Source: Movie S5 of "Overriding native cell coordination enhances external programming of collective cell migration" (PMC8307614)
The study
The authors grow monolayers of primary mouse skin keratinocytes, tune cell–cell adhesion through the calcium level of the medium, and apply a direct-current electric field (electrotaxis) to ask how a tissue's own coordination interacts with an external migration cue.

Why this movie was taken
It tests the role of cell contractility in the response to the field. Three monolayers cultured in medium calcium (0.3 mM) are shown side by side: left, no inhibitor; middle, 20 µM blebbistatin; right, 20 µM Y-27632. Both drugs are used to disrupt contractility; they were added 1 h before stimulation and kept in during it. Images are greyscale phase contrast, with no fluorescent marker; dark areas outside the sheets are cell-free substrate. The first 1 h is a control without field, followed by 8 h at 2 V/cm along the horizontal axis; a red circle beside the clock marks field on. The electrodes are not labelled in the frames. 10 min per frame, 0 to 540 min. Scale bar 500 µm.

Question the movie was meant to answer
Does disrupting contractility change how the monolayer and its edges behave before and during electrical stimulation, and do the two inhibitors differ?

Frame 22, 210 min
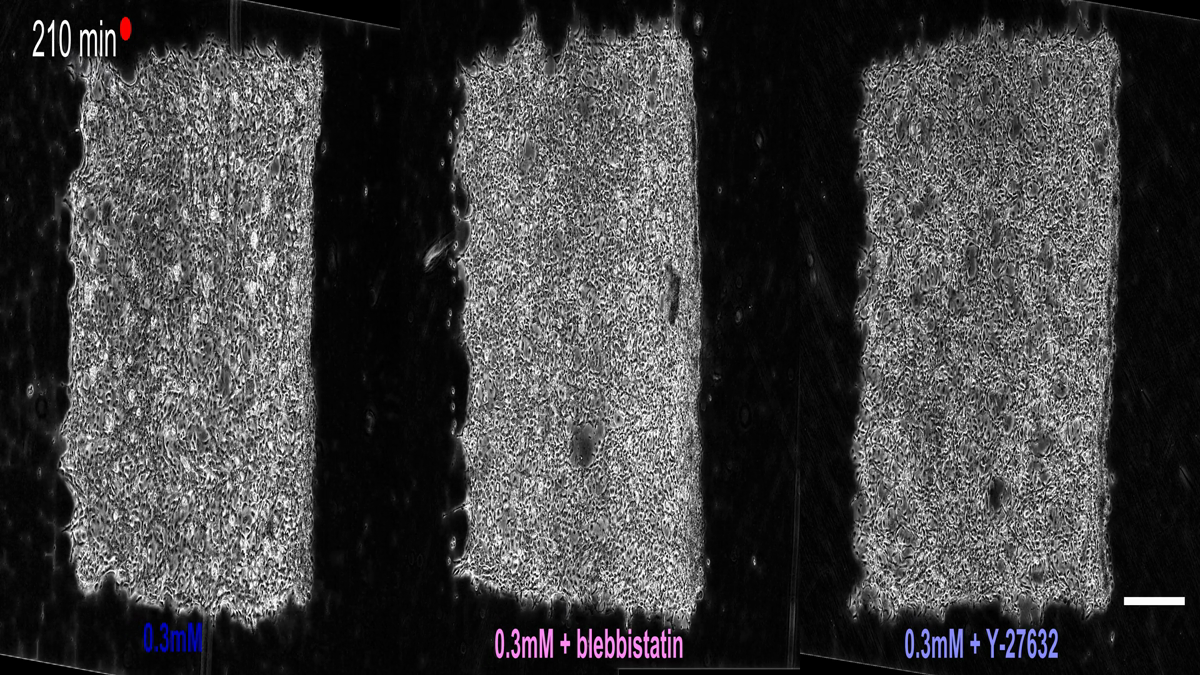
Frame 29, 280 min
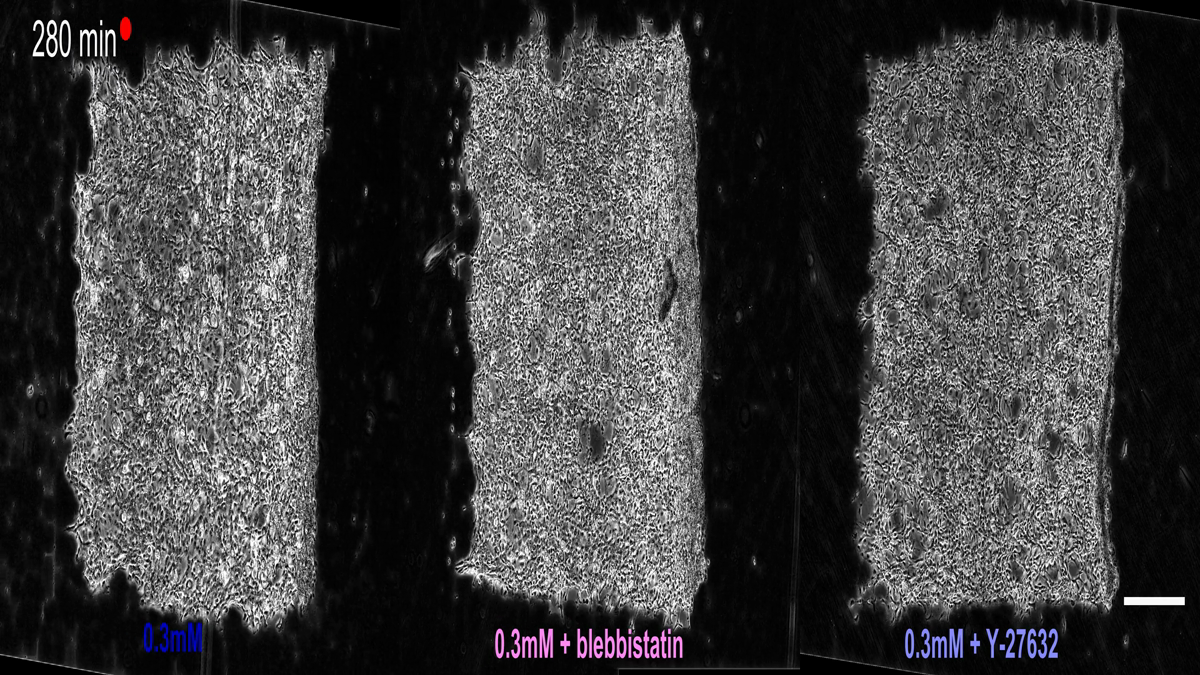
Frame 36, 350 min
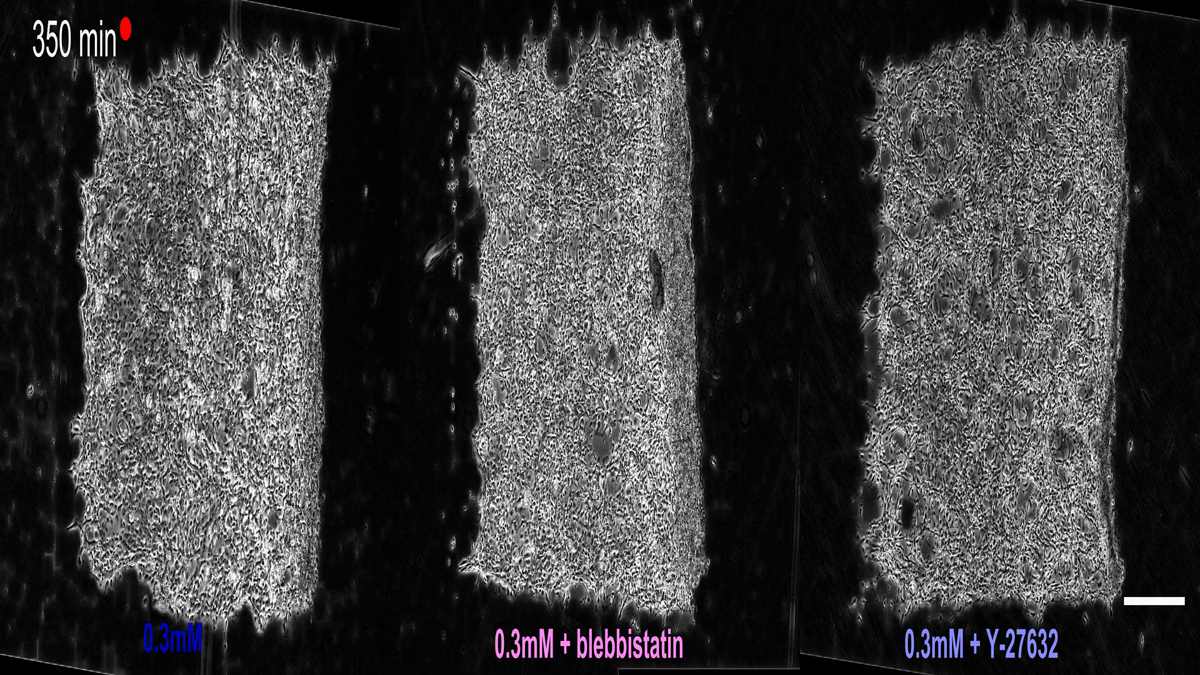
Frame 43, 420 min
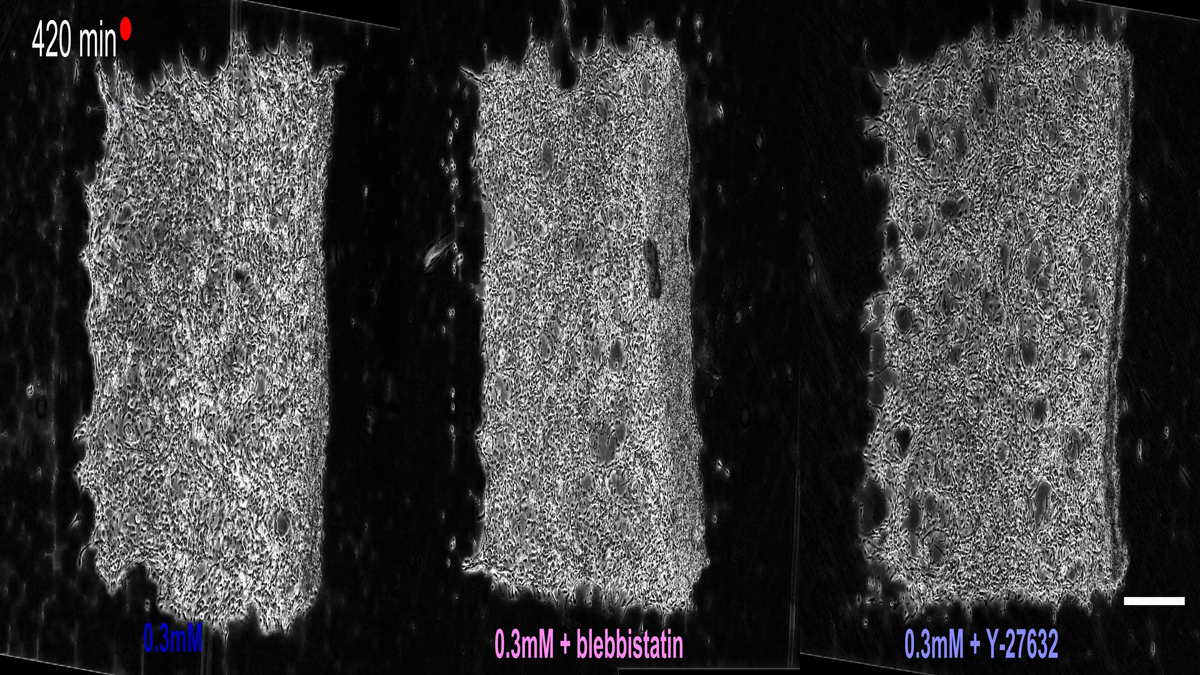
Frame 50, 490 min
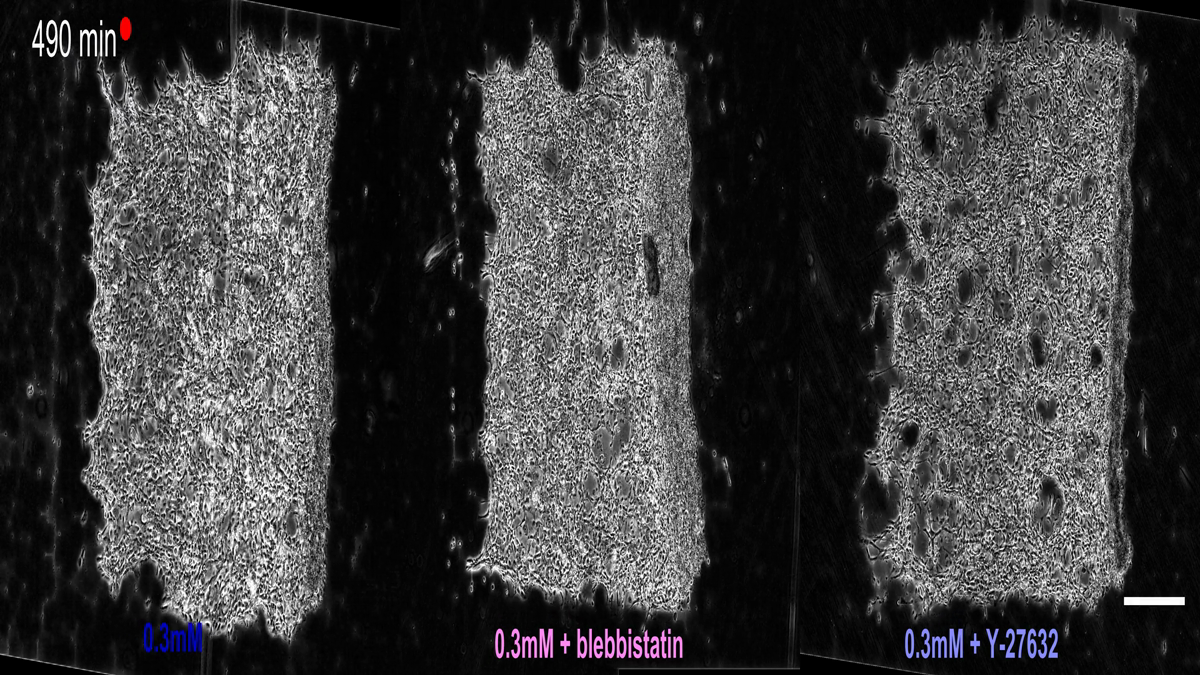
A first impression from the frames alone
A non-following front zone deepens rearward under blebbistatin, drifts against the field, then stops. Seen: the zone that does not follow the bulk deepens from about 130 µm (210 min) to about 330 µm (420 min). It drifts backward at about 15-25 µm/h from about 280 to 420 min, then barely changes, while the bulk still converges on it and slows. Cells only blocked by a stalled edge should stop, not move backward, so plain crowding does not explain it. Inference: the options are an injury or death front spreading inward, cells polarised toward the anode, elastic recoil of a compressed band, or a rearward-growing jam. The moving boundary and the drift-then-freeze order could separate these. There is one sheet per condition.

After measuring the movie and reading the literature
Stalled tissue front spreads rearward, reverses, then freezes
In one skin-cell sheet treated with blebbistatin and driven by an electric field, the strip behind the front edge stops following, deepens backward as row after row of cells turns round, creeps against the rest of the sheet for about three hours and then becomes almost still; spreading injury is the likeliest cause but was not tested.

The tests that would identify the cause, a membrane dye late in a blebbistatin sheet, field-off during the drift, and replicate sheets, cannot be run here. What follows is one sheet, read in 11 rows.

A keratinocyte sheet in a DC field moves as a body toward the cathode, here to the right. Under blebbistatin its edge first retreats about 165 µm in 90 min and pauses. From about 210 min a slower process begins inside: the strip that does not follow the bulk deepens in 11/11 rows, in the median from 136 to 398 µm by 420 min, or 85 to 322 µm by a stricter criterion, then grows no further and in most rows shrinks somewhat.

The strip also moves backward, faster than 5 µm/h in 9/11 rows, strongly in mid-sheet and scarcely in the two bottom rows. Raw kymographs show material lines bending back, while the background stays still. Tracers turn in order from the edge inward in 11/11 rows, and the boundary runs rearward at about 87 µm/h against incoming tissue. Crowding, though real, since tracers end twice as close together, should arrest cells rather than turn them.

After 450 min the strip is still in 10/11 rows. Its aligned frame-to-frame correlation is 0.94, above the bulk in 11/11 rows and above 0.87 at the same place before the field, but it was only 0.78 during the drift. So the order is turning, backward compaction, then stillness. It also darkens and loses contrast. Stillness is not proof of death: live 1.0 mM tissue in S2 reaches 0.93.

Control and Y-27632 sheets lack this, as do untreated S2 sheets. One 1.0 mM sheet with P-cadherin antibody deepens and reverses in 5/5 rows, but does not freeze. The behaviour therefore goes with severe retraction in two sheets and is not shown to be specific to blebbistatin. In S9, dye-marked damage thickens while the field is on and nearly stops after it, which favours progressive injury, but that dead band rides forward with its tissue, so death alone does not explain reversal.

The paper reports worse edge retraction under blebbistatin, n=10; I found no account of the interior front. Recoil in MDCK sheets occurs at other edges after field-off.

I judge that known edge damage spreading inward, with retraction, is the likeliest cause, about 50%; retraction of live tissue and jamming remain open.

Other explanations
Live-tissue retraction (dewetting-like) or elastic recoil as the main cause, 22%. For: strip moves back and shortens (edge tracer back 80 um, the one 180 um further in 52 um, after 240 min); the PCD-1 sheet reverses with no freeze. Against: recoil of a band compressed by the bulk should push the free edge outward, but the edge retreats; the later stillness is not predicted; contraction under a myosin II inhibitor needs incomplete inhibition or drug loss, untested.
Rearward-growing jam as the main cause, 20%; it surely contributes. For: bulk converges and slows, tracers 360 um apart end about 175 um apart; two bottom rows mostly arrest rather than reverse. Against: clear reversal in 9/11 rows; zone not brighter.
Cells repolarised to the anode, 6%. For: motion against the field. Against: bulk and Y-27632 sheet remain cathodal, motion decays to zero. Polarity cannot be resolved at 8.5 um/px.
Artefact, 2%. Background fixed; visible in raw kymographs; absent from control and Y-27632 sheets in the same pipeline.

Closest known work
Nearest: PMC8307614 (source, opened, passages): blebbistatin worsens leading edge retraction, n=10 sheets, and untreated edges are membrane-damaged. Left as new: the front inside the sheet, 250-400 um deep, that reverses in 9/11 rows with the field on and later stills, in one sheet.
PMC8962779 (opened, passages): MDCK edge zones behave unlike bulk and recoil backward, but at top, bottom and trailing edges after field-off.
PMC10925272 (opened, passages): continuum model with edges less responsive to the field; no reversing front in the passages returned.
PMC10365154, PMC10896364, PMC11186957, PMC6934852, PMC13440421: search openings only, not opened. The search was limited to open papers and a few queries.

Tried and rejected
Stage drift: rejected. Splice at the freeze: bulk speed and correlation show no jump at 440-450 min, rows still at different times. Correlation change caused only by sub-pixel motion: re-measured with sub-pixel alignment, zone still 0.94 against bulk 0.86 and pre-field 0.87. General behaviour of untreated 0.3 mM sheets or of either inhibitor: control and Y-27632 sheets move forward up to near the edge; S2 0.3 mM likewise. General behaviour of retracted high-calcium sheets: S2 1.0 mM retracts about 80 um, then creeps forward.
Against my reading: two bottom rows barely reverse; depth shrinks again in 8/11 rows after 420 min; live S2 1.0 mM tissue can be as still in texture as the frozen zone; S7 reverses without freezing; S9 dye band moves forward.
Not usable: dye depth in um (no scale bar found in S9; automatic S3 edge unreliable). The S8 untreated sheet looks like the S2 1.0 mM sheet and was not counted as a replicate. First S7 edge measurement was contaminated by the next panel and redone.

